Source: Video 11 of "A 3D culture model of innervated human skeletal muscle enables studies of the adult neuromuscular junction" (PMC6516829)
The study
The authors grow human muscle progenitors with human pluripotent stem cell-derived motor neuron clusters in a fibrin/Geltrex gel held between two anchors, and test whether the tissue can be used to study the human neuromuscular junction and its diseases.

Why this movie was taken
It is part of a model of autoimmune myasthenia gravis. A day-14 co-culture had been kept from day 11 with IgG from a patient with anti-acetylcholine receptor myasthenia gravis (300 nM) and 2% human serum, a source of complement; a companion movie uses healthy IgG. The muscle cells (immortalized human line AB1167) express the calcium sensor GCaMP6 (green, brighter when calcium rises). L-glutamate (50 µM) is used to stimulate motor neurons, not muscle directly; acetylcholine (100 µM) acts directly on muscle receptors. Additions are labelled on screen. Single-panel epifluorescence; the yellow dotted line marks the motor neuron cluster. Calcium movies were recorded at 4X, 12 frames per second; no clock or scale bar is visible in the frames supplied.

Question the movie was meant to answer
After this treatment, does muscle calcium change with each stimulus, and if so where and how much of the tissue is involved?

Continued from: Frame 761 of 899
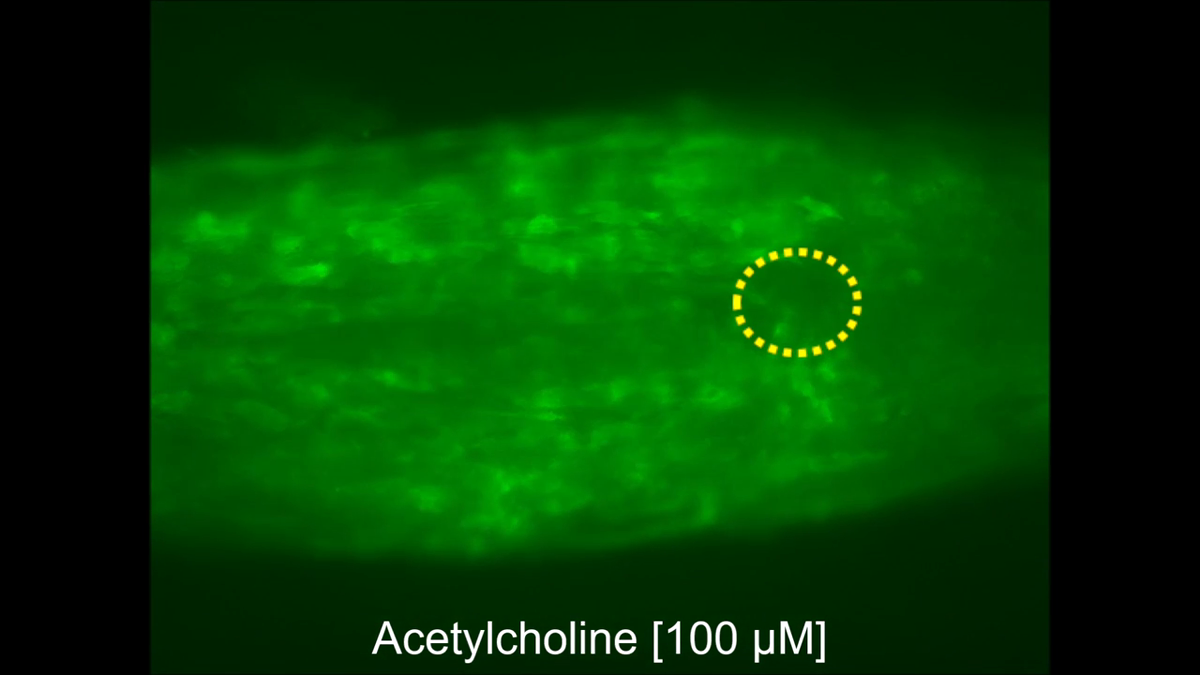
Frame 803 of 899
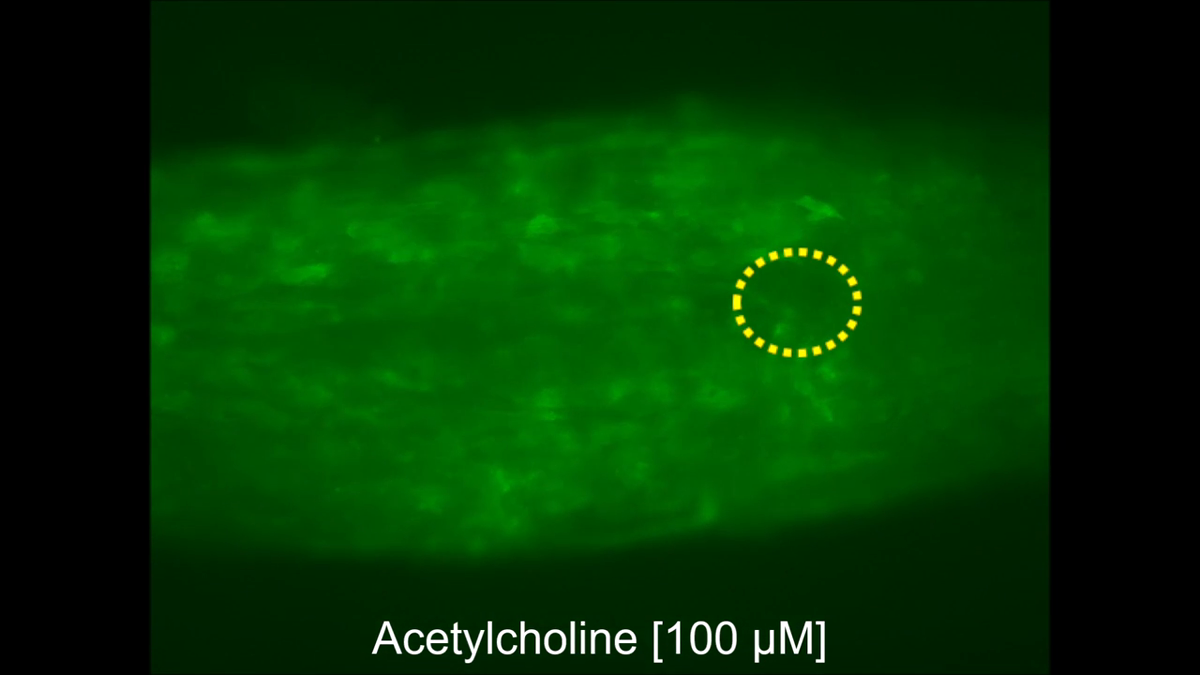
The muscle fibres continue to clear calcium and now seem to be approaching rest, with acetylcholine still labelled. Over about ten recorded images, GCaMP6 falls smoothly along both edges and in the interior, the difference between responding segments and dim muscle shrinks, and no fibre fires again.

The compact bright cell beside the cluster again stands out among the brightest objects, as it did before any stimulus. It darkens only as the glow around it does, and its excess over that glow holds steady. It works as a rough internal reference: bleaching or weaker illumination should have reduced that excess too, so most of the fall is probably calcium leaving the fibres' cytoplasm. Because it never flared above its surroundings with acetylcholine either, it may be an unhealthy or unresponsive cell with fixed high signal.

A round cell far from the cluster and a few short segments still glow, through slower clearance or more sensor. Recovery this widespread makes lasting calcium overload unlikely in most fibres, but does not measure receptor loss to patient IgG.

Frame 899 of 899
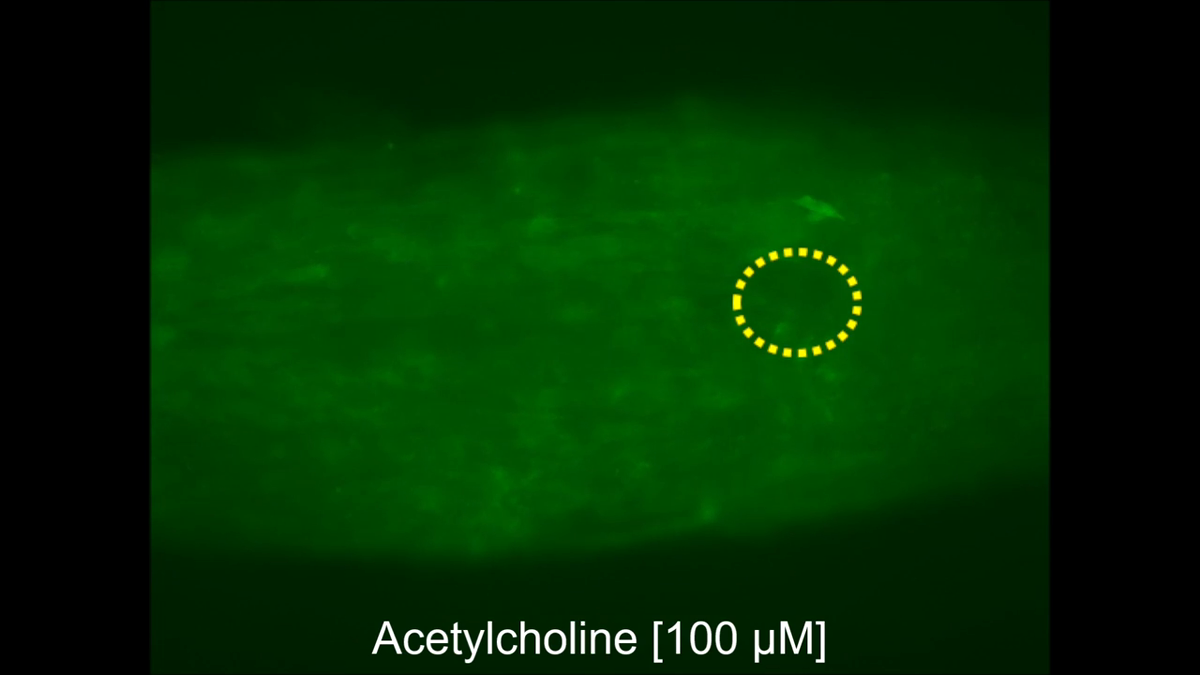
The muscle fibres have now cleared most of the calcium released under acetylcholine and settle close to rest, with no second response. Over these last 22 or so recorded images, GCaMP6 falls about twice as far in the first half as in the second, so recovery is levelling off; the interior is within about a tenth of its rise of the pre-acetylcholine level. The round cell and short segments that still glowed fade too, which points to slower clearance more than extra sensor, while the compact bright cell by the cluster persists. SERCA has probably caught up as desensitization or acetylcholine breakdown removed the drive.

Across the movie, glutamate was followed by a few brief transients in two fibres and no broad response spreading from the cluster, whereas acetylcholine raised calcium in many fibres across the band. Fibres therefore kept usable receptors and calcium stores, and the weakness under glutamate lies upstream of calcium release. Endplates weakened by patient IgG and complement fit well, but silent neurons or poor innervation would look alike; the healthy-IgG tissue can help separate them.

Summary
Motor neurons excited by glutamate should release acetylcholine, which opens muscle receptors, depolarizes fibres and releases stored calcium, reported by GCaMP6. The file repeats each recorded image about four times (seven images per 30 frames), so times are best counted in recorded images; seconds assume 12 images per second. Before any stimulus, one distant fibre gave a faint transient. Glutamate stayed labelled for about 78 images (6.5 s). In the first half or so, two fibres released calcium repeatedly, one within half a cluster's width of the motor neurons, and once together; then the tissue was nearly silent. A whole-field dimming as the label ended suggests a clip join, so unknown time may have passed.

Acetylcholine raised calcium from the first sharp image after its label, first along one edge, then without pause across many fibres. The rise peaked after about 19 images (1.6 s) and was half gone about 25 images (2 s) later, near rest at the end. Desensitization or acetylcholine breakdown probably reduced the drive while SERCA cleared calcium. Fibres thus kept usable receptors and calcium stores. Weak glutamate drive fits endplates damaged by patient IgG and complement, but the neurons' firing was not seen.

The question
This movie answers the descriptive question clearly. Muscle calcium hardly changed after glutamate: one fibre was active at frames 147–207, 217, 267 and 297, a second, near the cluster, at about 193, 217 and 241–265, with one faint local event at 405. Acetylcholine raised calcium across much of the visible band, from frame 547 to a peak near 625–629. Both edges and much of the interior responded; muscle beyond the cluster responded weakly. At frame 899 about nine tenths of the interior rise had reversed.

The cause is answered only partly. In the healthy-IgG companion movie, many long fibres and one whole edge brighten soon after glutamate, though some of its fibres are also active before it. The contrast supports impaired transmission in the patient-IgG tissue, and in a similar human model patient sera raised complement deposition and reduced glutamate-evoked muscle calcium [PMC12817423]. This is one tissue of each kind, with no record of this tissue before IgG, so fewer innervated fibres or silent neurons could still contribute, and receptor loss is not measured.

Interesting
1. Muscle calcium fell to near rest with acetylcholine still labelled (frames 629–899, about 63 images), whereas healthy-IgG tissue remained mostly bright at the end of its clip. Desensitization is likely and acetylcholine breakdown possible; faster loss of drive through fewer receptors is a guess, and display saturation limits the comparison. Carbachol, which resists cholinesterase, or a cholinesterase inhibitor, then washout and a second dose, would help separate these.

2. Two fibres fired repeatedly under glutamate, together in the same recorded image at frame 217 but otherwise mostly apart. Surviving connections from the cluster are possible, but spontaneous firing is not excluded because another fibre flashed before glutamate; low to moderate confidence. Blocking receptors with d-tubocurarine, imaging the neurons, and longer unstimulated baselines would decide.

3. Muscle at the cluster responded late to acetylcholine. Its flank peaked near frame 647, and a small spot inside the outline reached half its rise at 619, about ten images after the band, and peaked near 685. Its rise began before a focus shift at 627, so delayed drug access to muscle touching the cluster is more likely than focus alone; moderate confidence. Z-stacks with muscle and neuronal markers, and repeated doses at fixed focus, would test this.

